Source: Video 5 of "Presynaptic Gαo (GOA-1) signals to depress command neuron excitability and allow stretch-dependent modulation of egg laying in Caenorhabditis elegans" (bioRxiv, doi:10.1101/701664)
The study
The authors alter signalling by the G protein Gαo (GOA-1) with mutants and cell-specific transgenes, and test what this does to calcium activity in the HSN neurons and vulval muscles and to egg laying.

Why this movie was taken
It is the wild-type control for vulval muscle recordings in animals with altered Gαo signalling. It shows an adult, about 24 h after late L4, moving freely between a coverslip and an agar chunk, in a period the caption calls an egg-laying active state. The vulval muscles express GCaMP5 (calcium-sensitive) and mCherry (reference). Colour shows the GCaMP5:mCherry ratio, from blue (low calcium) to red (high), over a grey image of the body. The caption puts the head at right and tail at top; the worm and the manually adjusted stage may move. The movie opens on a title card and has fades. Confocal, recorded at about 20 frames per second; playback speed and scale are not given.

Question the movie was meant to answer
When, where and how strongly does calcium change in the vulval muscles of a control animal, and how does this relate to its behaviour?

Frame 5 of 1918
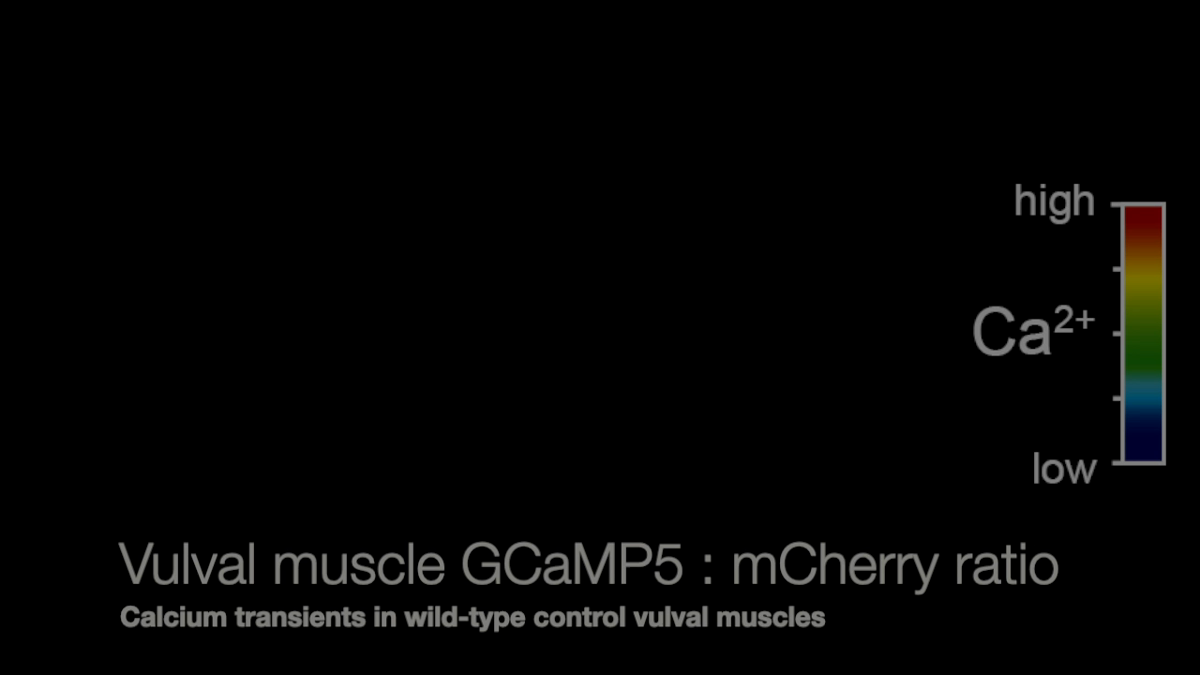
The egg-laying system of *C. elegans* ends in the vulval muscles, vm1 and vm2, arranged in anterior and posterior groups around the vulva, midway along the ventral side. From other work, the paired HSN neurons release serotonin and NLP-3 neuropeptides that make these muscles excitable, while cholinergic VC neurons synapse mainly onto vm2 and ventral cord motor neurons provide input in phase with body bends. Calcium entering the muscle drives contraction. Weak, local transients give twitches, whereas strong transients shared by the anterior and posterior muscles open the vulva and expel eggs. Animals alternate between inactive periods of about twenty minutes and active ones of a couple of minutes. Gαo restrains the circuit, in part by reducing HSN excitability and transmitter release, so this wild-type animal, with that brake intact, sets the baseline for the mutants.

GCaMP5 reports calcium, and dividing by mCherry corrects for much of the movement and focus change in a crawling worm, so a rising ratio should mean rising muscle calcium.

The muscles' present state cannot yet be read: only the title and calcium scale are showing, with no animal in view. The caption's active state predicts frequent transients, some perhaps strong enough to release eggs, but that remains to be seen.

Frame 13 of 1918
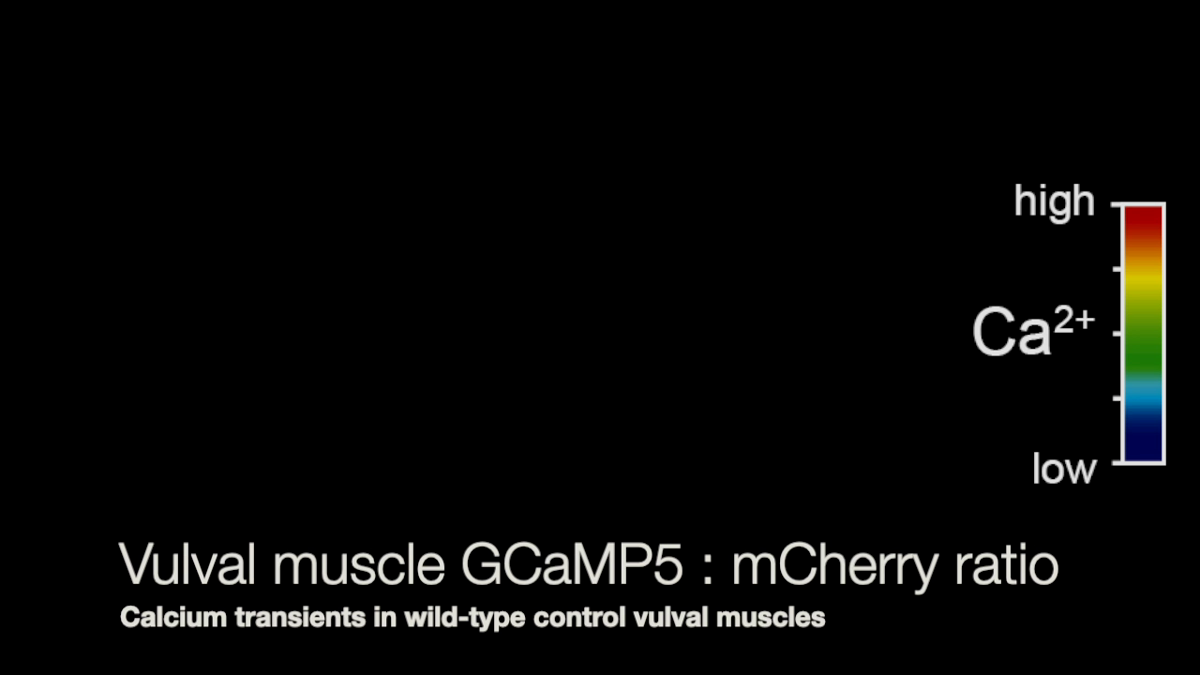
The vulval muscles are still out of view, so nothing can yet be said about their calcium or about egg laying: only the title card is fading up, now nearly at full brightness, and that brightening is not a calcium signal.

The scale that is now fully legible runs from low to high without numbers, so it will rank the muscles' calcium within this recording but give no concentration. The first useful reading will be the resting ratio between transients. Against that baseline, a brief rise confined to one muscle group would suggest a twitch, whereas a strong rise shared by the anterior and posterior groups would be the candidate for vulval opening. Only an egg seen leaving the vulva would confirm that such a transient succeeded, since in other recordings strong muscle activity does not always release one.

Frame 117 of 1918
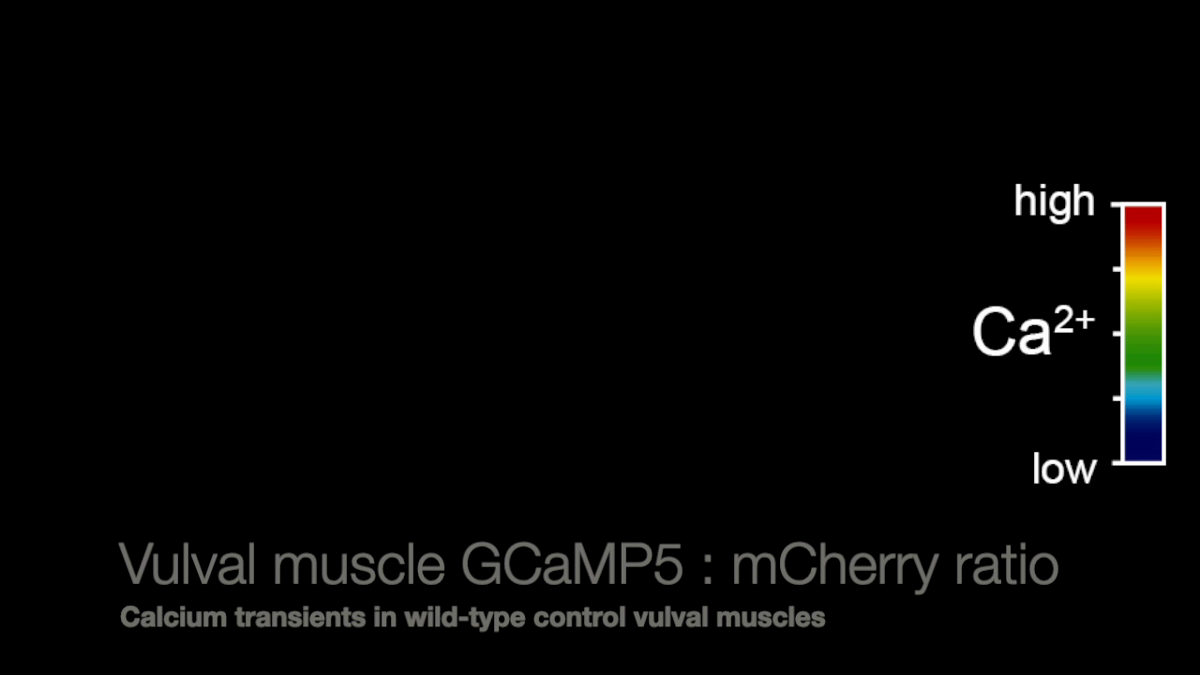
The vulval muscles have still not come into view, so this interval gives no evidence about their calcium, the worm's movement or egg laying. The absence of signal is an absence of recording, not a quiet circuit.

The title is now fading out while the calcium scale stays on, probably to serve as the key for the recording.

If the animal also appears through a fade, its first apparent rise in ratio could come from the editing rather than from calcium entering the muscle. A real transient should change the muscles' ratio while the surrounding body image keeps a steady brightness, and should then decay as the cells clear calcium.

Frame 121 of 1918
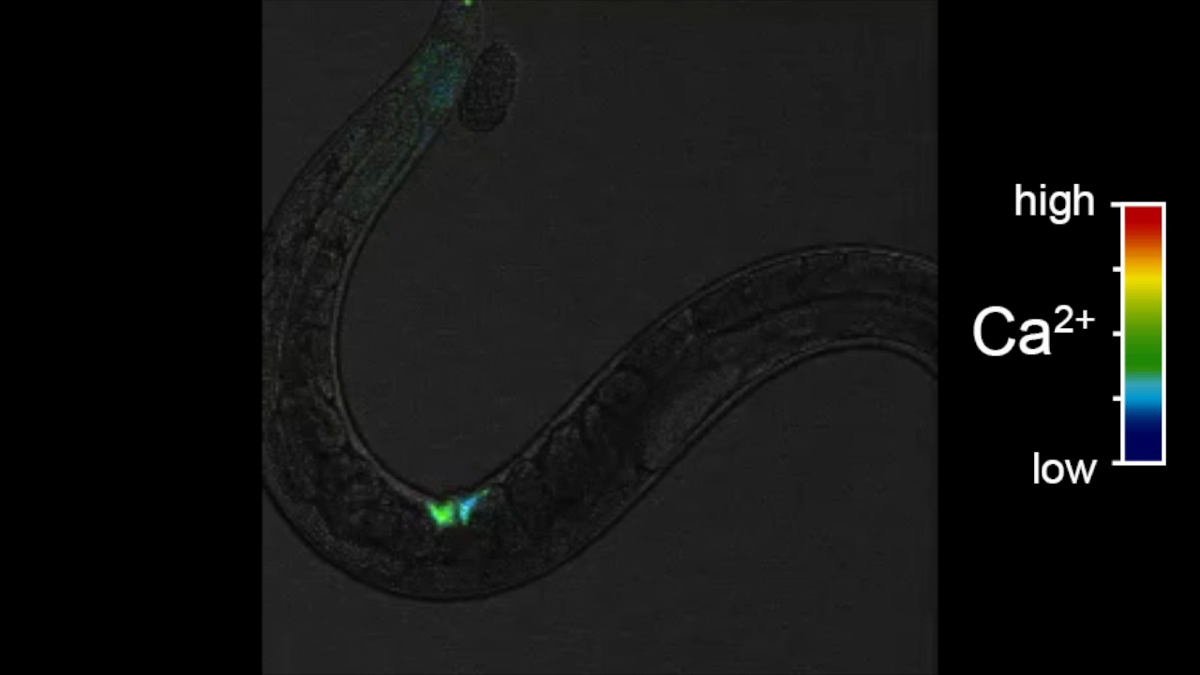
The vulval muscles are now in view, and their calcium is unequal: the posterior group, on the tail side of the vulval slit, has an intermediate ratio, about a third of the way up the scale, while most of the anterior group is a little lower. No muscle reaches the top of the scale and no egg is emerging, so this is not a strong transient shared by both groups. It could be the resting level or part of a weak, local twitch. The animal appears abruptly, already at almost full brightness, so the apparent onset is an edit and not a calcium rise.

The vulva lies inside a deep body bend, so the ventral side here is shortened; whether calcium follows this posture needs several bends to test. Rounded outlines inside the body are probably eggs held in the uterus. An oval, egg-like body beside the tail suggests earlier laying, but its release was not seen. The diffuse tail signal lies outside the vulval muscles, probably gut autofluorescence or other reporter expression.

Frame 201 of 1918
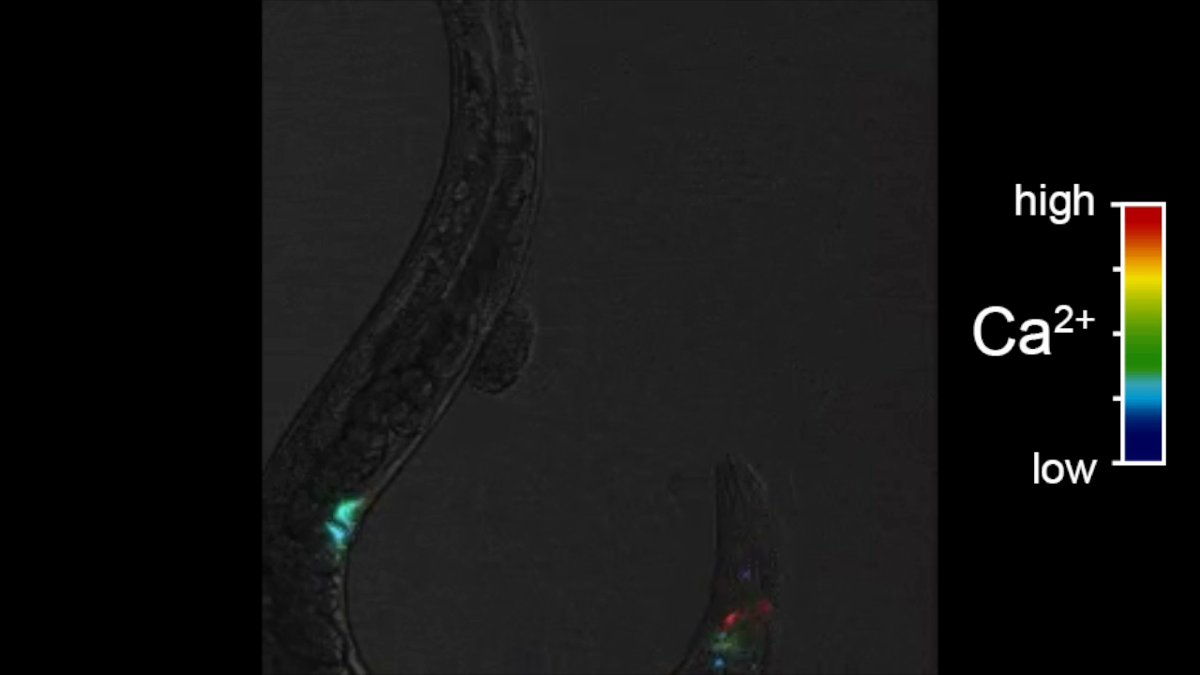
The vulval muscles settle to lower calcium without making a strong transient, and the worm then backs up. The posterior group's small excess drains away mostly while the animal is almost still, with the vulva deep inside the ventral bend; the anterior group stays low and barely changes. Only afterwards does the body slide tail-first past the stationary egg-like object, slowly and then quickly, until the head comes into view and the vulva leaves the deepest part of the bend. By then the two groups are nearly equal.

Because the fall comes before the posture changes, a held ventral bend did not keep the posterior muscles excited. The tail end of a small, local twitch, with the muscle clearing its calcium, is the simplest reading; a slight change of focus is also possible. Either way the earlier asymmetry looks less like a fixed resting level.

No egg leaves the vulva. The object's independence from the moving body supports its being an already laid egg. High-ratio spots in the head are not vulval muscle activity, and may be other reporter expression or noise where the signal is dim.

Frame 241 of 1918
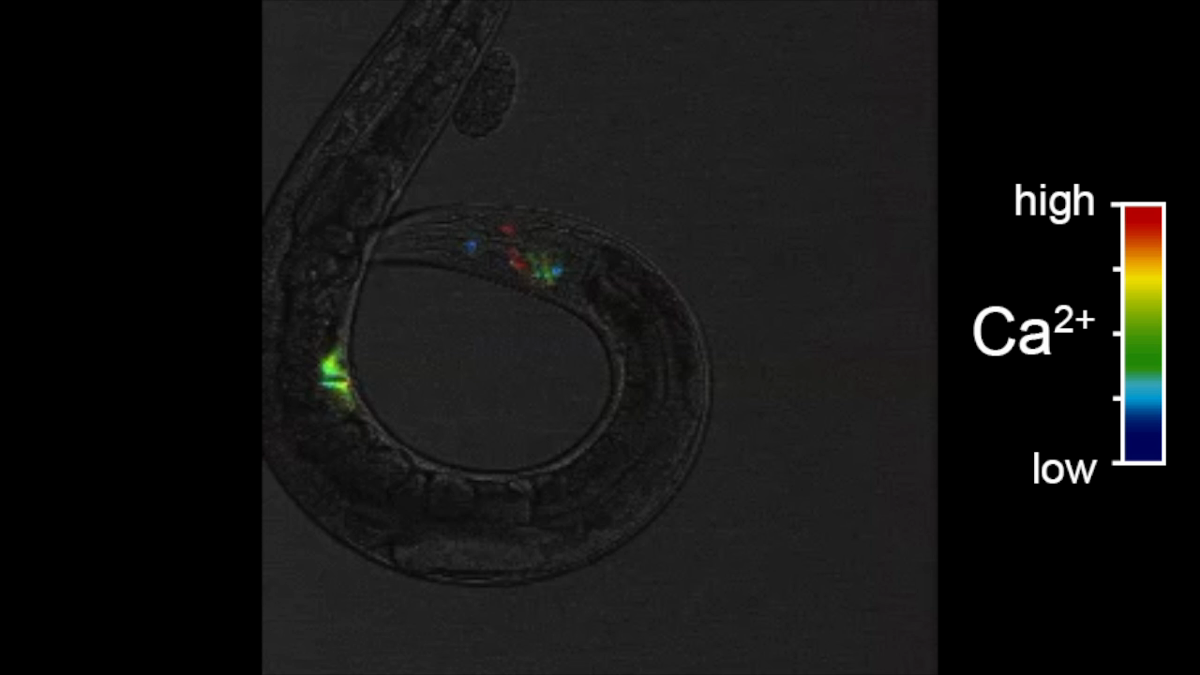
The vulval muscles now make a modest calcium transient shared by both groups. They rise almost together from their low resting level to just under the middle of the scale: the posterior group, already slightly higher, brightens throughout its body, while in the anterior group the strongest rise is at the ventral tip beside the slit. The body image keeps steady brightness, so this is probably a real calcium rise, though it remains well below a maximal response. The slit does not widen and no egg emerges, so the muscles are probably twitching without opening the vulva. In other work, twitches are strongest at the ventral tips, in vm1, which is driven by the locomotor neurons VB6 and VA7 (PMC5142809).

The rise accompanies a change in behaviour: backing stops, the head curls ventrally, and the worm moves forward past the stationary egg as the front half closes into a loop, as in an omega turn. The rise begins slowly before the loop closes and steepens as the ventral bend reaches the vulva. This fits posture-linked motor input, probably acting on muscles already made excitable by HSN signals. A spontaneous transient at the same moment remains possible, since neuronal activity is not recorded.

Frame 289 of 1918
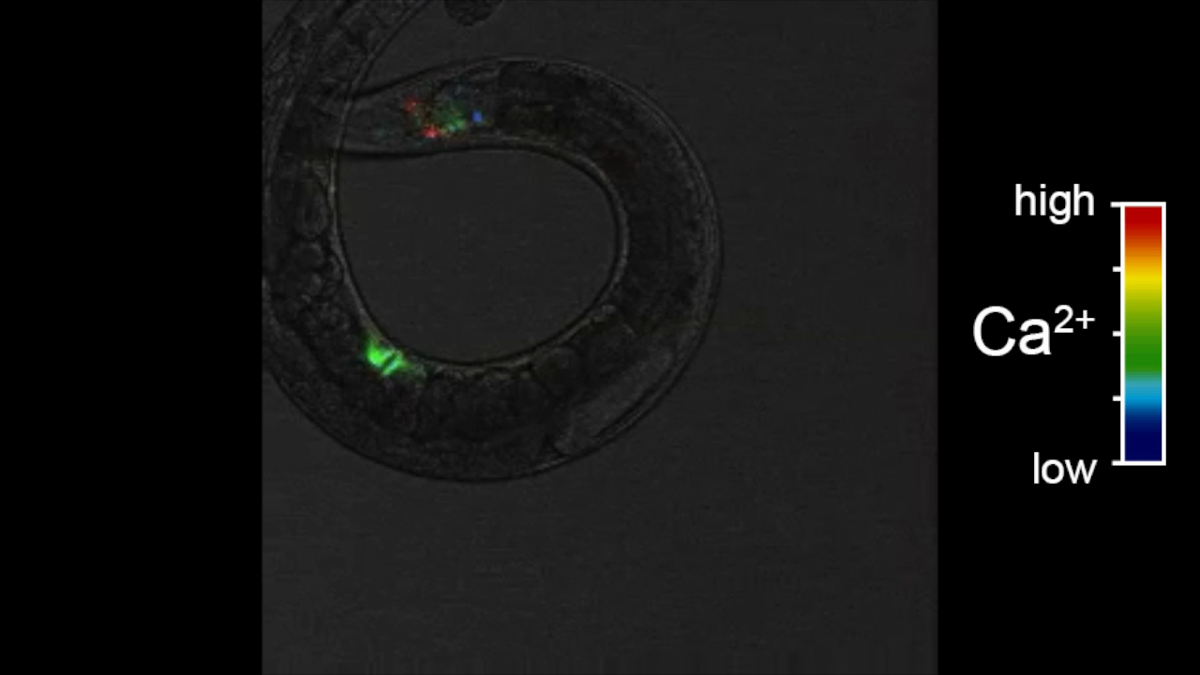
The vulval muscles hold their shared calcium rise for a while and then recover together. Both groups stay near the middle of the scale at first, with the posterior slightly higher and peaking a little later, then slip to the lower-middle, still just above their earlier resting level. The muscle groups stay close together across the slit and no egg emerges, so the transient most likely produced a twitch rather than an effective opening.

The worm keeps crawling forward, with its head passing across the rear body and the vulva following around the loop. Calcium falls while the vulva is still inside this ventral bend, so posture alone does not set it. Excitatory input may come mainly as the bend forms and then wane, leaving muscle pumps to clear calcium. Continued weaker input could explain the remaining elevation, although slow clearance or slow GCaMP5 unbinding would look similar. Eggs still line the uterus near the vulva, so lack of eggs does not explain the failure to lay.

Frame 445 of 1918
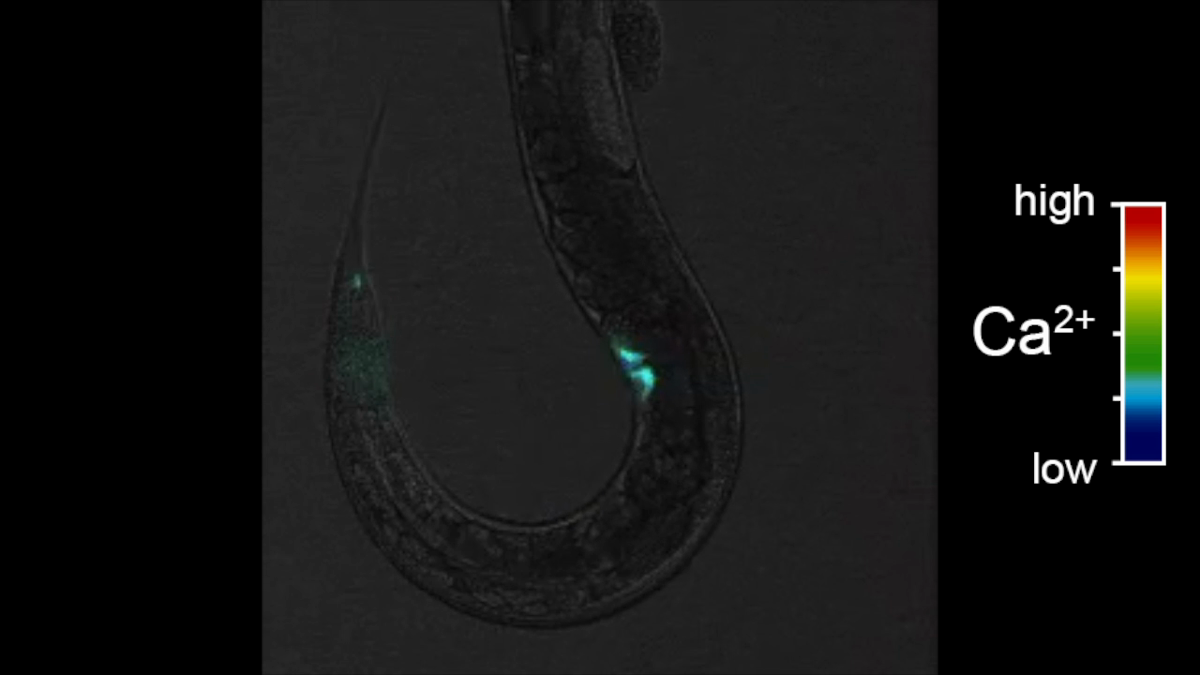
The vulval muscles finish recovering without laying an egg, and over this last part the two groups differ. The anterior group drops to the low-middle range first, while the posterior group lingers slightly higher, with one small rebound, and then declines gradually to almost the same level. The posterior group was also the stronger of the two at the peak of the twitch, so it both responded more and outlasted the anterior.

Meanwhile the worm crawls forward out of its loop. The head passes the laid egg and leaves view, the tail arrives, and the vulva reaches the front edge of the bend as the bend shifts tailward along the body. Motor input travelling with the bend would probably leave the anterior muscles first, but their fall starts while the vulva is still deep inside, so unequal drive or clearance is equally plausible. The extended posterior decline suggests waning input rather than one brief burst, although unknown playback speed limits this. The vulva stays closed to eggs throughout, consistent with a subthreshold twitch.

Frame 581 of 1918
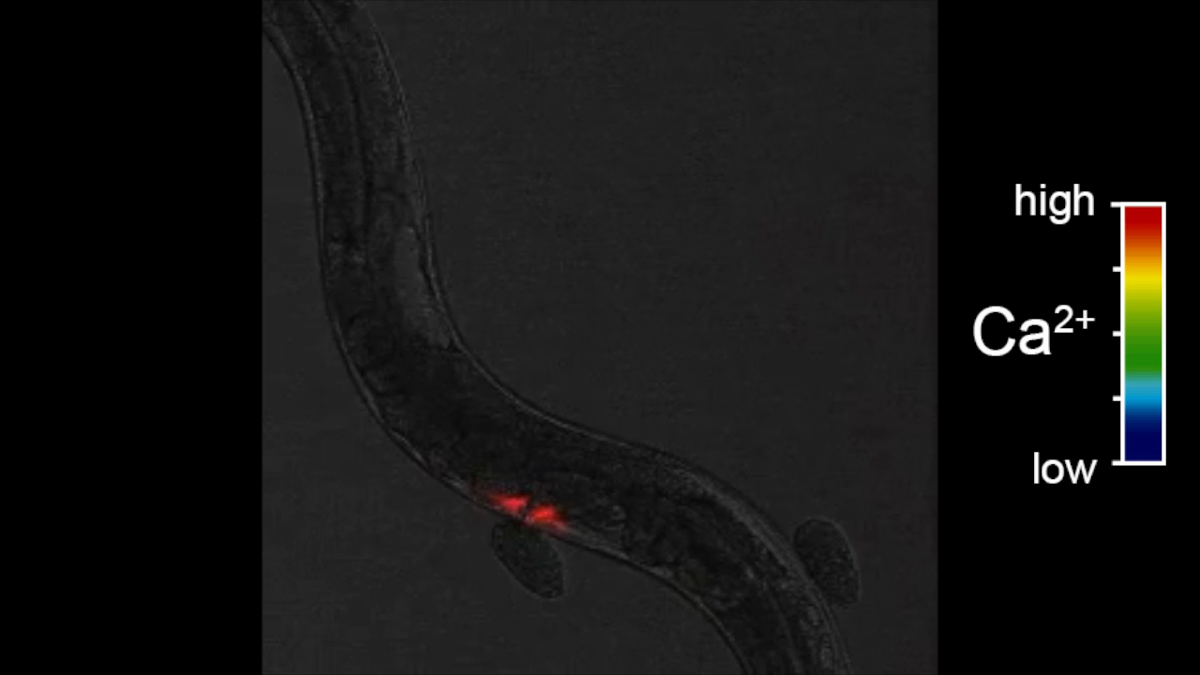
The vulval muscles now make a strong shared transient, open the vulva and lay an egg. Calcium climbs in both groups from their resting, low-middle level; the anterior is briefly ahead, then the posterior reaches the top of the scale and stays there while the anterior fluctuates below it. When the anterior joins it at the top, the two groups pull apart across the slit to about 1.7 times their former separation within some 16 frames. The egg is then outside, where none was shortly before, and the groups close up again. This widening is the mechanical opening itself, and it starts as the anterior muscles join, which suggests that contraction on both sides completed it, probably including vm2. In other work the HSNs are needed to coordinate the anterior and posterior muscles (PMC5142809).

The rise starts as the vulva leaves the old loop, and calcium peaks as a new ventral bend reaches it; by the time the egg is out, that bend has moved tailward. Rhythmic motor input on muscles already excited by HSN would fit, but neither neuron is recorded. The older egg's matching form supports its having been laid earlier.

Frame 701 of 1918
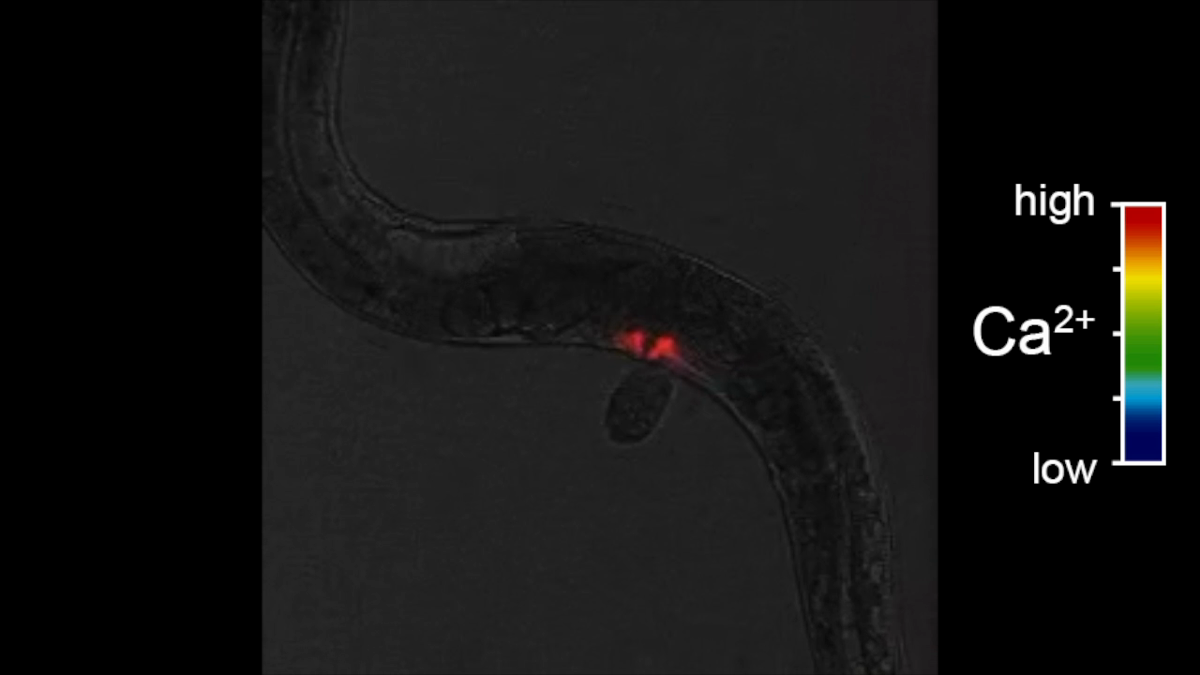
The wild-type vulval muscles partly relax after the first laying, then contract again strongly enough to lay a second egg. As the worm crawls forward and leaves the first egg behind, the anterior group falls to mid-range while the posterior stays higher. The posterior climbs back to the top of the scale first, and the anterior follows. After both have stayed there for some 20 frames, the groups pull apart to about twice their spacing, an egg appears between them, and they close again as soon as it is out. So anterior recruitment may be needed but is not immediately sufficient: contraction must be sustained before the slit gives way, perhaps because an egg must also be positioned and squeezed through.

Calcium dips while the vulva lies on the outer side of a bend and peaks as the next ventral bend, travelling back from the head, reaches it. The egg is out as that bend lies around and just behind the vulva. Repetition strengthens the case for rhythmic motor drive on muscles that HSN probably keeps excitable, although stretch feedback from the egg-filled uterus could also contribute.

